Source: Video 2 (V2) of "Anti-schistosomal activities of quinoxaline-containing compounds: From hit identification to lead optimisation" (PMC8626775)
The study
The authors screen small molecules built on a quinoxaline core, and newly synthesised analogues, on several life stages and species of Schistosoma (parasitic blood flukes), scoring worm movement and appearance in culture.

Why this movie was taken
It goes with the tests on adult worms of species other than S. mansoni. It is most likely Schistosoma japonicum (Philippine isolate, from mice); a companion video covers S. haematobium, and no label in the frames gives the species. Three panels side by side, labelled in blue: left, DMSO (solvent control); middle, compound 31 at 100 nM; right, compound 33 at 100 nM. Greyscale transmitted-light view with no fluorescent marker. Each well received about 5 male worms, occasionally with 1 or 2 females; not all need be in view. Worms were checked at 5, 24, 48 and 72 h of incubation at 37 °C; which of these is shown is not stated. No scale bar, clock or frame interval is given.

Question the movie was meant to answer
How do the movement, shape and appearance of the worms compare among the three panels?

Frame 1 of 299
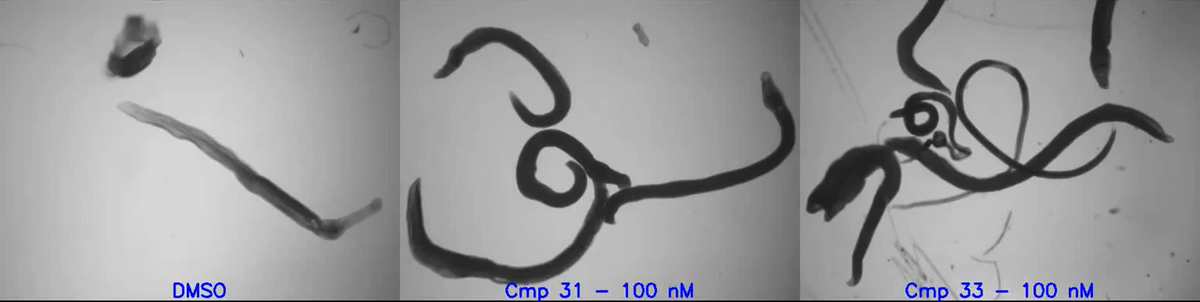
These are adult schistosomes, mostly males: flatworms that in a host live in veins, gripping the vessel wall with an oral and a ventral sucker. Under the living syncytial tegument, circular muscle lengthens the body and longitudinal muscle shortens and bends it; neurons coordinate the two. The male's flattened flanks fold into a canal that holds the thinner female. Movement therefore reports on nerve, muscle and energy supply together, and the experiment asks whether 100 nM of compound 31 or 33 disturbs it.

In DMSO, one worm is stretched long and its tissue is spread thin enough to pass light, as expected if the longitudinal muscle is relaxed. The bend near its narrower end probably marks the ventral sucker. Its neighbour is compact and dark, either contracted or rearing toward the viewer.

With compound 31, the worms are uniformly opaque and hold hooks and a coil, so their muscle may be more contracted. With compound 33, thick, dark males lie beside long, slender loops that are probably a female. Opacity could also come from thicker bodies or gut pigment, and a normal worm can curl for a moment. Only later frames will show whether these postures are held or part of active movement.

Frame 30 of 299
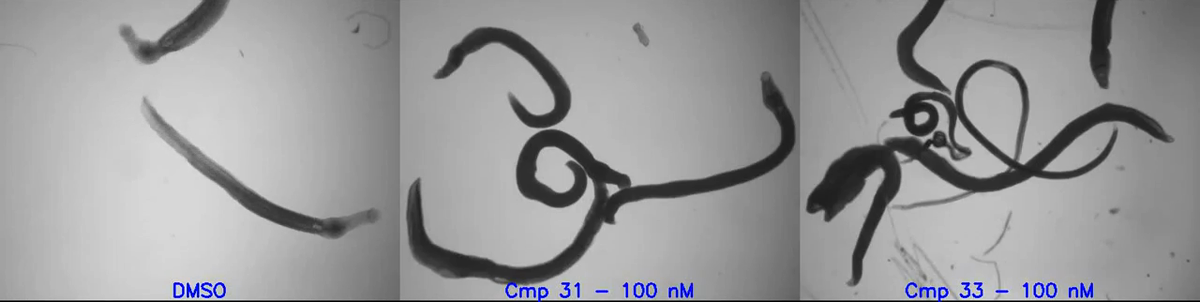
The DMSO males are driving coordinated, local muscle contractions, so their nerve-muscle system works. The upper worm unfolds from its end-on posture: its pale, slender forebody reaches out ahead of a swelling that is probably the ventral sucker, then flexes back at that point. Longitudinal muscle shortening on one side would bend it, while circular muscle squeezes the forebody thin. The lower worm keeps its head region nearly in place while its hind body bows, and its thin tail turns edge-on. The sucker may be anchoring it, though attachment cannot be seen.

The worms with compounds 31 and 33 hold every hook, coil and loop. The only changes are minute: with compound 31 one hooked tail tip drifts by about a fifth of its width, and with compound 33 the slender worm's tapered end shifts even less. Their postures so far are held, fitting paralysis, sustained contraction or death, though a brief pause is still possible.

The compact DMSO worm was folded toward the viewer, not fully contracted, so darkness alone is weak evidence of muscle state.

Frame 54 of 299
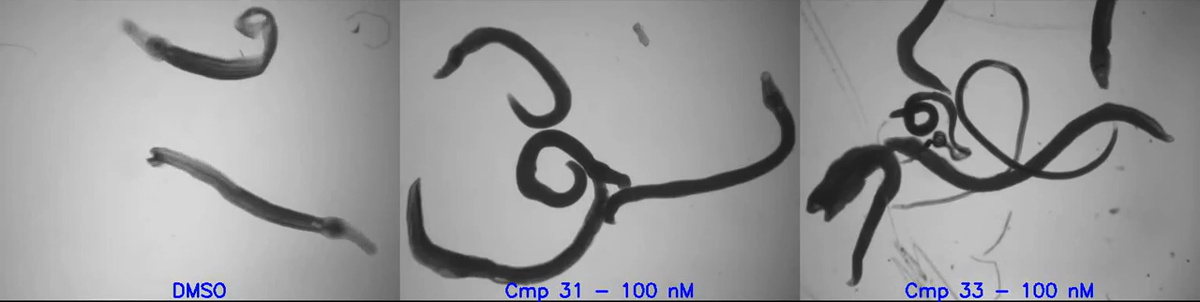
The DMSO males are bending and reshaping their bodies region by region, with the ventral sucker area as the pivot. In the lower worm this area hardly shifts, while the forebody flexes from one side to the other and the hind body swings across. This strengthens the idea of anchorage, though suction itself still cannot be seen. The upper worm straightens its forebody and sweeps its hind body into view, ending in a hooked tail, probably as longitudinal muscle shortens along the inner side.

The lower male's tail changes from a thin point to a dark, notched, two-lipped end while its visible length falls by about a tenth. The tail is therefore probably bending toward or away from the viewer, so that the fold and its two flanks are seen nearly end-on. Flanks rolling in around the female-holding canal could add to the notch.

The worms with compounds 31 and 33 still hold every curve, even at the suckers and tails, so a brief pause is less likely. Stillness alone cannot separate paralysis from death.

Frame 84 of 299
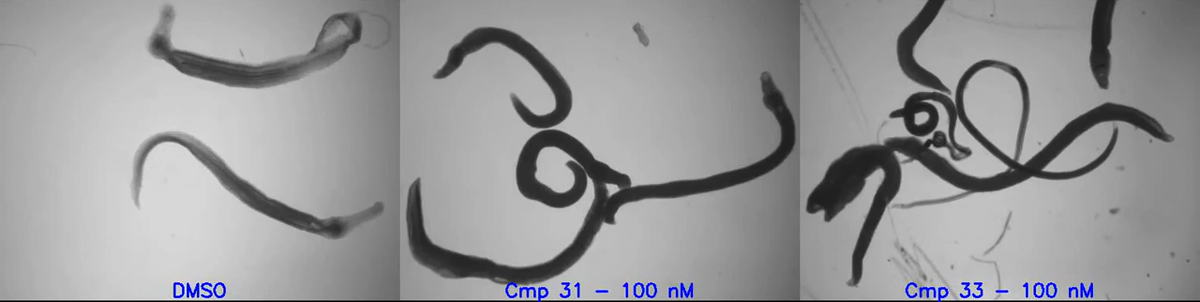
The DMSO males relax one body region while contracting another, so the control neuromuscular system is both shortening and releasing muscle. The lower worm's hidden tail swings out within a single image step as a long, tapered hook, then opens into a broad arc over the following steps, probably as longitudinal muscle on the inner side lets go. The length that reappears supports a tail folded toward or away from the viewer. Meanwhile its forebody stretches, pulls back into a short bend and stretches again, with the ventral sucker region almost fixed, resembling probing from an anchor.

The upper male cocks its forebody upright while its hooked tail closes into a loop, which then widens. Its hind body turns broader and paler, with lengthwise streaks, probably because its thin flanks are unrolling or turning face-on.

The worms with compounds 31 and 33 show no bending or probing of the body. With compound 31, the hooked tail tip makes one slight flick between two images, by about a fifth of its width. That could be a residual twitch or a nudge from the fluid.

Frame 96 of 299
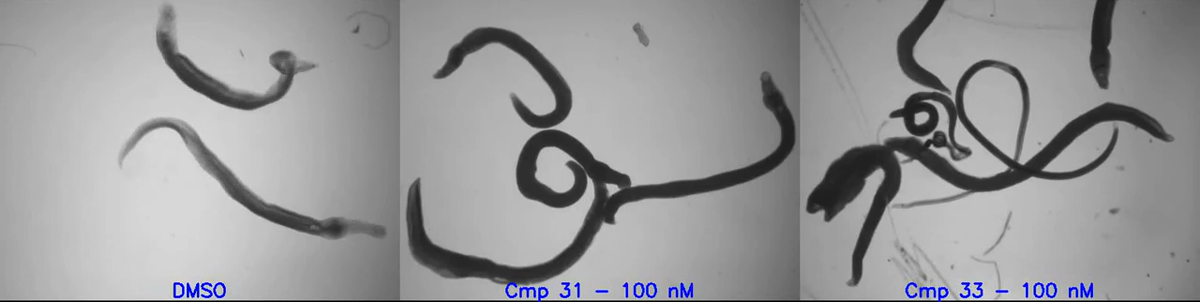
The upper DMSO male curls and twists its hind body, which needs longitudinal muscle to shorten along one side while other muscle adds torsion. The mid-body bows more deeply, the wide tail loop swings inward, and the tail winds into a tight loop with its pale, pointed tip sticking out. As the hind body narrows, a thin, pale strip lines the inside of the curve and dense tissue the outside. The strip is probably a flank seen as the body rolls side-on, so the earlier broad, streaked look favours turning over unrolling, and the curl is probably toward the canal side.

The lower male keeps its forebody extended, with the sucker region almost still, as its tail arc opens further. Both males change in steps because each image is held for six frames. The order of events can be trusted, but their absolute speed cannot.

The worms with compounds 31 and 33 show no visible bending, twisting or relaxation.

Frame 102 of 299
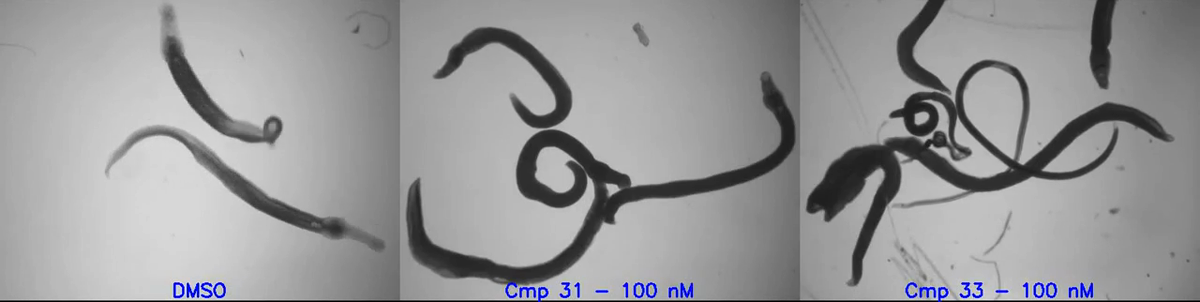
The upper DMSO male releases its mid-body bend while keeping its tail curled, so its nervous system is setting muscle tone separately along the body. The deep bow opens into a shallow curve and the hind body swings toward the neighbouring worm, probably as longitudinal muscle lets go on the inner side. The tail stays wound, but its broad, pale loop becomes a narrow, open ring, which suggests that the tail has twisted edge-on. The mid-body turns evenly dark and its inner pale strip now shows only near the tail. This fits the trunk rolling again, or its flanks closing over the canal; one view cannot separate the two.

The lower male's tail arc flattens and reaches outward, while its forebody dips around the nearly fixed ventral sucker region, again resembling probing from an anchor.

The worms with compounds 31 and 33 keep the same coils and hooks, with no visible release of tone in any region.

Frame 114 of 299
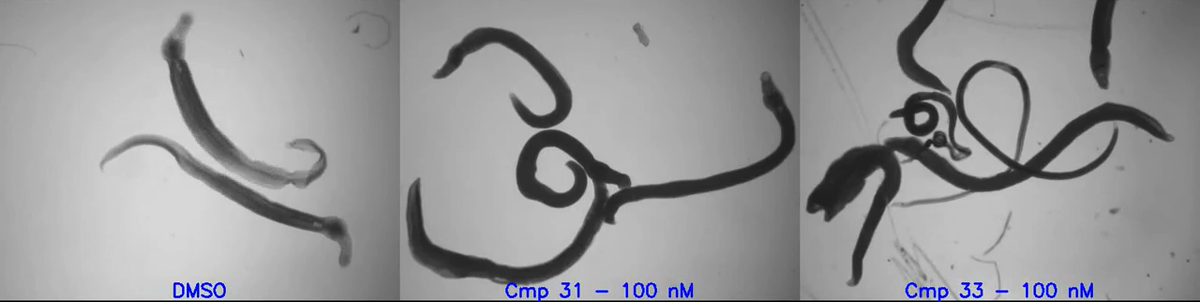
The upper DMSO male lengthens its whole hind body as it uncurls and untwists its tail, probably as longitudinal muscle relaxes and circular muscle squeezes. The tight ring widens and then opens into a broad hook, and the visible body grows by roughly half, although the closed ring and a roll make that figure rough. The hind body rolls face-on, with pale tissue now on both sides of a dark midline rather than along one edge. This supports reading the earlier one-sided strip as a flank seen from the side. The midline may be the pigmented gut or the cleft of the canal. A pinch just before the hook suggests some twist remains there.

The lower male holds its forebody outstretched, then shortens and bends it sharply, while the ventral sucker region stays almost fixed. Longitudinal muscle contraction probably drives this retraction. The upper male also shortens and tilts its forebody, so one end contracts as the other extends, further evidence of regional control.

The worms with compounds 31 and 33 keep their bends, coils and forebodies. With compound 33, the slender, probably female worm's pale end begins a barely visible sideways creep, so this worm may not be wholly still.

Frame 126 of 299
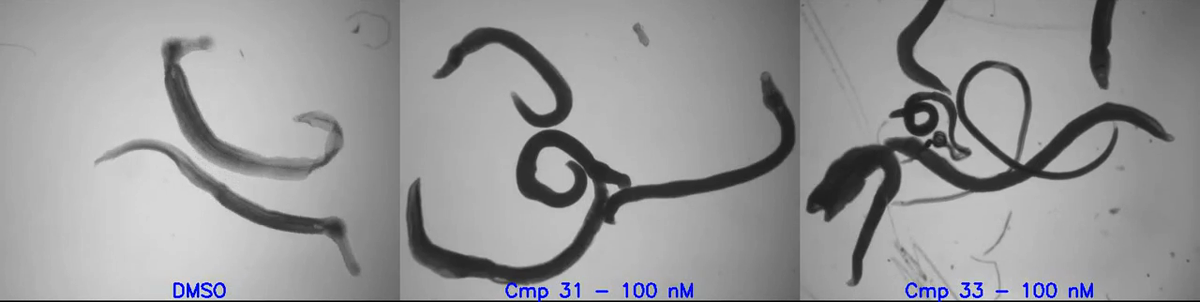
The upper DMSO male swings its forebody down to nearly a right angle at the ventral sucker and then thins and lengthens it, while its whole body grows about an eighth longer. Longitudinal muscle shortening on one side probably makes the bend, and circular muscle squeezing makes the stretch. Its trunk bows more sharply while the tail hook reaches outward and loosens. The face-on stretch with its thin dark midline extends farther toward the tail, and the pinch now sits where the hook begins, so the remaining twist has probably shifted tailward.

The lower male re-extends and swings the forebody it had shortened, again around a nearly fixed sucker region, completing a retract-and-reach cycle. Its tail straightens outward. A step appears midway along its body, with paler, uneven flanks behind it, suggesting local contraction or the start of a roll.

With compound 33, the slender worm's loop and pale end shift slightly, by less than half that worm's width, through weak muscle action or passive drift. With compound 31, only one hooked tail tip shifts slightly. The thick worms in both groups show none of the forebody movement seen in DMSO.

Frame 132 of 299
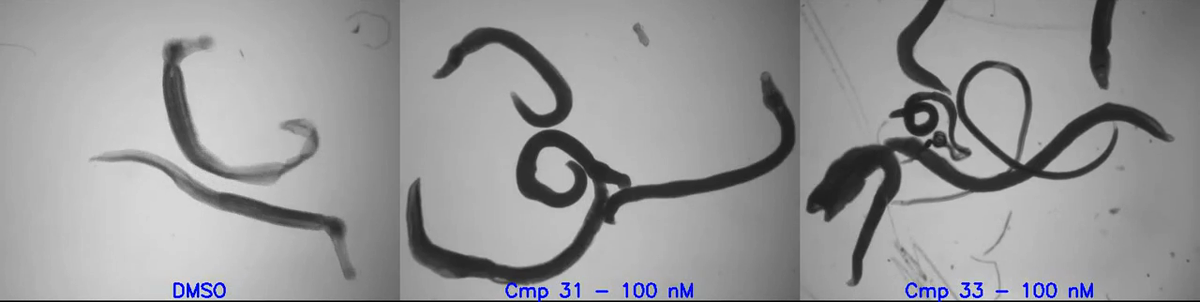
The upper DMSO male draws its tail hook inward and rolls its trunk, so bending and torsion again act together. Longitudinal muscle on the inner side probably pulls in the hook, while the trunk loses most of its pale outer margin and narrows as it turns edge-on. Only a short, leaf-like stretch still lies face-on, and the pinch behind it now sits nearer the head, with a narrow, twisted segment leading to the hook. The torsion therefore spreads headward, reversing the tailward shift I inferred last time.

The lower male straightens its trunk and flattens its tail arc, probably by relaxing the inner side of the bend. The step at its mid-body sharpens into a clear border between dark front and pale hind parts. The flanks may overlap over the canal in front and open behind, doubling the tissue light must cross; a local twist could look similar. Its forebody swings only slightly around the sucker region.

The worms with compound 31 hold their postures, and with compound 33 only the slender worm's faint creep continues.

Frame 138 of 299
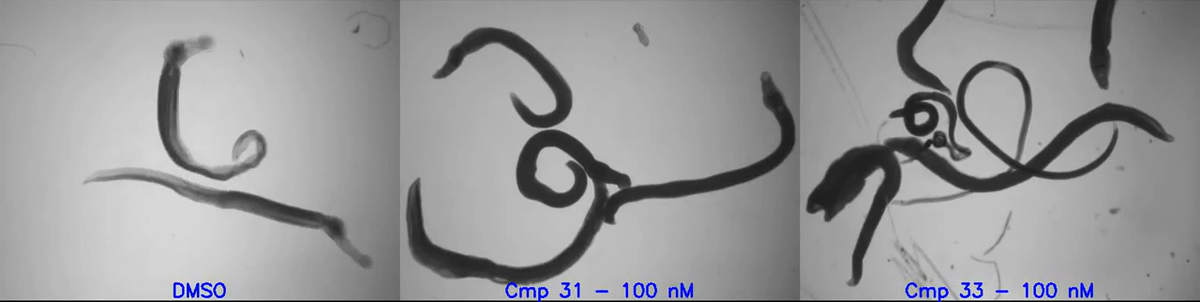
The upper DMSO male winds its loose tail hook into a nearly closed ring, probably because longitudinal muscle shortens along the inner side of the tail. The leaf-like stretch that lay face-on rolls side-on, so pale tissue now lines mainly the inside of the curve from trunk to ring, with dense tissue outside. The body therefore faces more nearly the same way along its length, and the torsion that was spreading headward has largely resolved, leaving a slight kink. Repeating the earlier tight curl with the pale flank inside supports curling toward the canal side. Its forebody barely moves, so the tail is working on its own.

The lower male opens its forebody bend until it lies closer to the trunk's line, while its hind body flattens further. The dark-to-pale border softens but stays in place as the body straightens, which slightly favours overlapping flanks over a local twist.

The worms with compounds 31 and 33 hold their postures; one hooked tail tip with compound 31 shifts back very slightly.

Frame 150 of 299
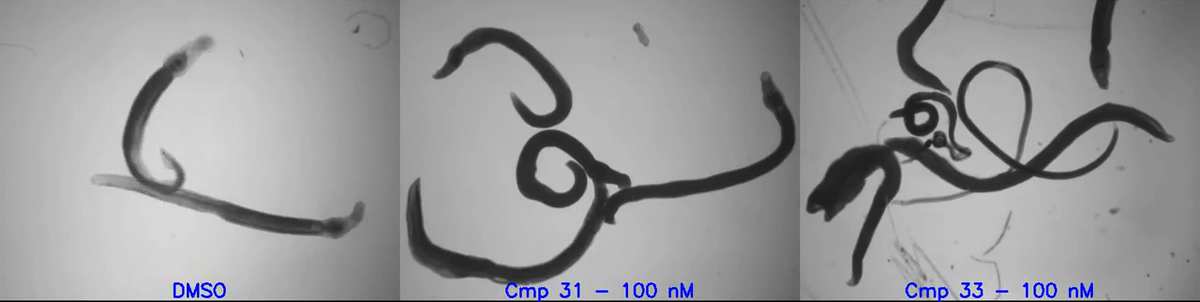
The upper DMSO male changes muscle tone in opposite directions at its two ends. Its tail ring first tightens and turns edge-on, then releases into an open hook with a pointed tip, probably as longitudinal muscle shortens and then lets go on the inner side. Meanwhile, the bend at the ventral sucker opens, so the forebody comes nearly into line with the trunk, which swings around that almost fixed region. The slight kink before the tail smooths into an even curve, suggesting the remaining torsion has resolved.

The lower male shortens its outstretched forebody and flips it to the opposite side, again pivoting at the sucker region, starting another retract-and-reach cycle. Its dark-to-pale border stays at the same place along the body, though its edge grows less abrupt; this still slightly favours overlapping flanks over a twist. The upper male's curve now crosses its hind body, but contact is uncertain and no clear recoil follows.

The worms with compounds 31 and 33 show no visible movement in this interval; even the slender worm's faint creep with compound 33 has almost stopped.

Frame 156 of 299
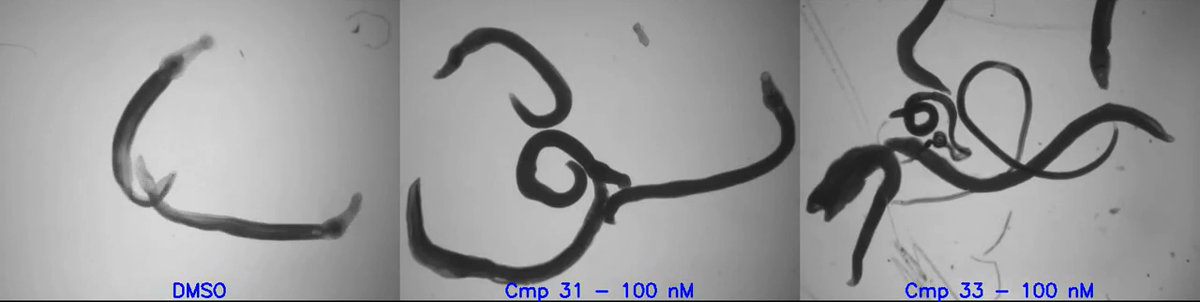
The lower DMSO male bends its hind body sharply up across the neighbouring worm, probably by shortening longitudinal muscle along the inner side. Its straight, pale tail becomes a raised, leaf-like tip. The hind body also rolls side-on, placing pale flank inside the curve and dense tissue outside, as in the upper male, so both probably curl toward the canal side. Dense tissue now runs along the outer edge past the old dark-to-pale border, leaving only a small step. I had slightly favoured overlapping flanks there; a local twist now looks more likely.

The upper male opens its tail hook into a pointed wedge and thins and lengthens its forebody, again relaxing and stretching separate regions. The tails cross, so touch could have prompted the lower male's bend, but contact remains unproven. The lower male's forebody lengthens while its sucker region barely moves.

The worms with compounds 31 and 33 hold their postures, apart from a very slight shift of one hooked worm's ends with compound 31.

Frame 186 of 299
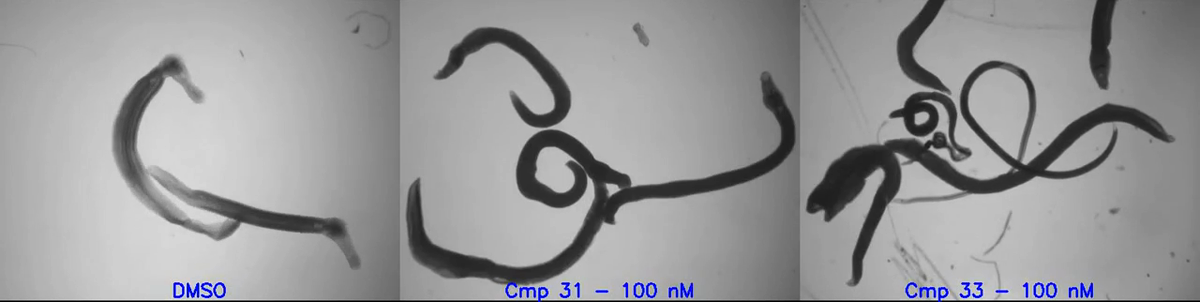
The lower DMSO male straightens its raised hind body and then draws it back. The tail first slides across its neighbour's trunk, then withdraws to lie alongside while the ventral sucker region stays nearly fixed. The body becomes darker and somewhat thicker, so longitudinal muscle is probably shortening it, though some tilt could add to this. Its dark-to-pale border sharpens again much closer to the tail tip, so it is not tied to one place as I earlier described; a travelling twist or flanks closing progressively would explain it.

The upper male rolls its trunk face-on: the pale inner strip gives way to a dark, streaked midline with pale flanks, broadest outside the curve. A pinch marks remaining torsion before its tail hook. Each male also shortens its forebody, flips it to the other side and re-extends it, the upper one first, so the reach cycles need not be synchronised. The tails overlap without obvious recoil, and contact stays unproven.

With compound 33, the slender worm's loop shifts by about half its own width, and the thick worm it crosses sags slightly, its end beside the tangle dipping and paling. The debris stays put, so this is not stage drift; weak muscle action and a passive pull are both possible. The compound 31 worms hold their postures apart from slight shifts of one worm's ends.

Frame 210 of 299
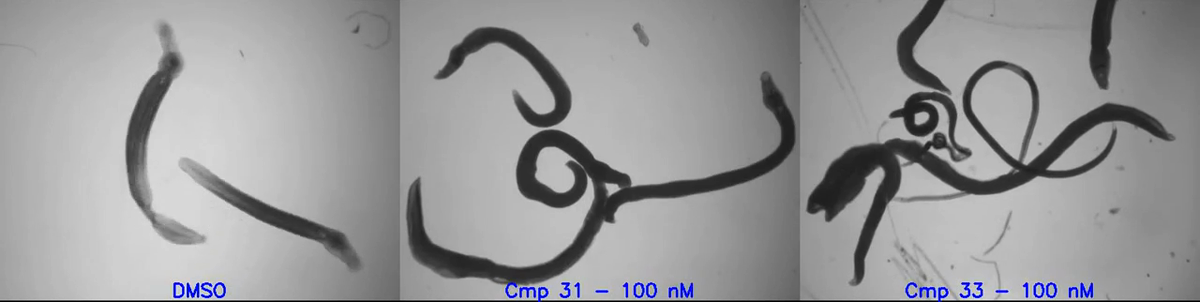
The DMSO males unbend and move apart, each using different muscle action. The upper male flips its forebody over the ventral sucker to point away from the trunk, then brings it nearly into line. Its deep trunk bow opens late in the interval, probably as inner-side longitudinal muscle lets go. Its tail hook unfolds into a pale, leaf-like blade, while the pinch narrows to a waist, so torsion is probably concentrated there. The trunk loses its streaks and turns dark, with pale tissue left mainly on the inner side near the waist, which fits rolling side-on again or its flanks closing.

The lower male draws its tail clear of its neighbour and becomes shorter with its sucker region shifting little, supporting longitudinal shortening. Its dark-to-pale step fades into a smooth taper, which favours a transient twist or flank movement over a fixed feature. The tails separate without sticking, and no touch response can be inferred.

With compound 33, the slender loop keeps shifting the same way, and the hanging end of the folded thick worm starts to swing slowly, so at least two worms change position; active and passive causes remain open. With compound 31, only one worm's ends waver slightly.

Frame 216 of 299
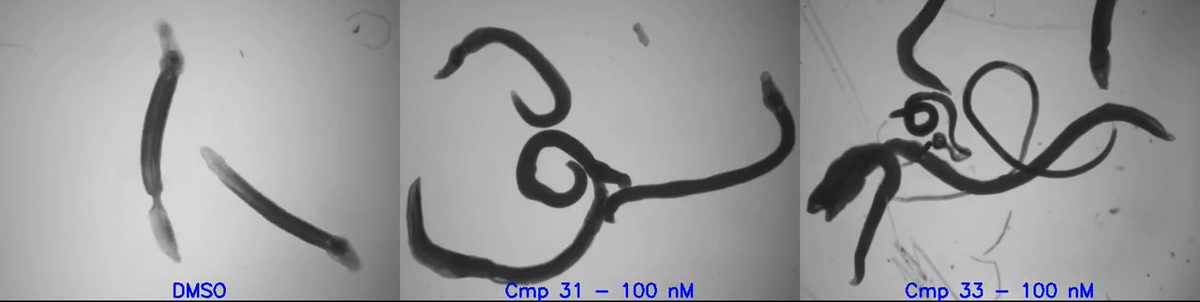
The upper DMSO male releases its trunk bow while holding a narrow waist ahead of the tail, so it sets bending separately from whatever forms the waist. Inner-side longitudinal muscle probably relaxes, bringing the tail blade from a sharp angle almost into line with the trunk as the ventral sucker region stays put. The waist becomes a longer, even neck behind a rounded, dark trunk end. I attributed it to torsion, but a ring of circular muscle contraction now fits about as well; a ribbon-like body twisted edge-on could look the same. The trunk's pale inner strip disappears, consistent with further rolling or closing flanks.

The lower male pulls its tail tip back toward its almost fixed sucker region and bows slightly, probably by longitudinal shortening. Its pale tail narrows, and a shouldered dark-to-pale step returns, again suggesting a transient twist or flank movement.

The folded thick worm with compound 33 swings its hanging end very slightly farther, while the slender loop pauses. With compound 31, one hooked tail tip slips back by about a sixth of its width and the other worms stay still.

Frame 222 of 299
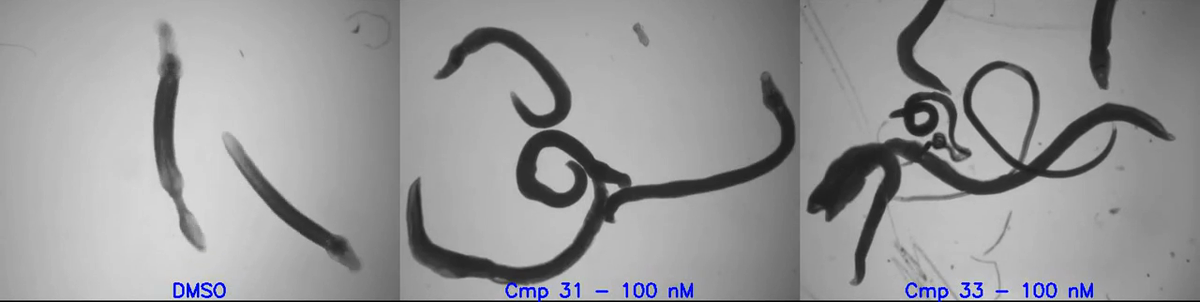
The upper DMSO male rolls its body and swings its tail while keeping a narrow neck ahead of it. The tissue just in front of the neck opens into pale flanks around a dark midline, replacing the blunt, dark trunk end. On the tail blade, the dense margin switches from one side to the other, so the blade has probably rotated too. This tips the balance back toward a twist at the neck, though circular muscle squeezing could contribute. The blade also shortens, either by longitudinal contraction or because the neck has shifted tailward. The ventral sucker region stays put but looks narrower, as if turning side-on.

The lower male shortens a little further as it swings its tail sideways around its nearly fixed sucker region and bows slightly more, probably because longitudinal muscle contracts more strongly on one side. Its shouldered step smooths into a slim taper again, supporting a reversible twist or flank movement.

With compound 33, the slender loop and the hanging end of the folded thick worm creep on in the same directions. The compound 31 worms keep their curves apart from a very slight shift of one tail tip.

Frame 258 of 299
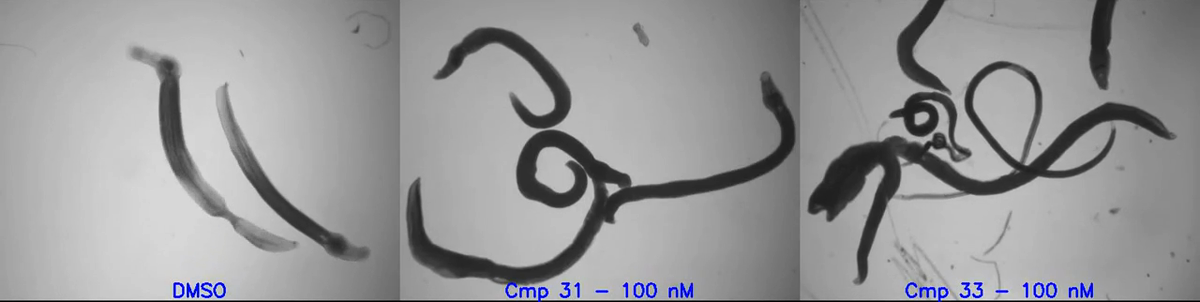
The DMSO males lengthen again after shortening, probably as circular muscle squeezes and longitudinal muscle lets go; each grows by about a quarter to a third before the upper one starts to draw back. The upper male's hind body reaches out and bows toward its neighbour, while its forebody folds to nearly a right angle at the almost fixed ventral sucker region, so one end extends as the other bends.

Its hind trunk and tail blade both open face-on, with pale flanks around a dark midline that runs straight through the shortened neck. My preference for a twist there now looks too strong: local muscle squeezing or inturned flanks fit as well, though a half-turn would also leave both sides face-on. Late on, the trunk darkens toward the neck, again suggesting rolling or closing flanks.

The lower male extends its hind body, which becomes pale and streaked, then hooks its pointed tail. A brief step in its outline smooths away, and its forebody bends sideways late.

With compound 33, the slender loop and pale end shift further, the folded thick worm's hanging end swings on, and a pale, rounded lump rises at the end of the thick worm beside the tangle, as if that end rolls or lifts. These slow, one-way shifts could be weak muscle action or passive settling. Compound 31 worms keep their curves, with only slight shifts at one worm's ends.

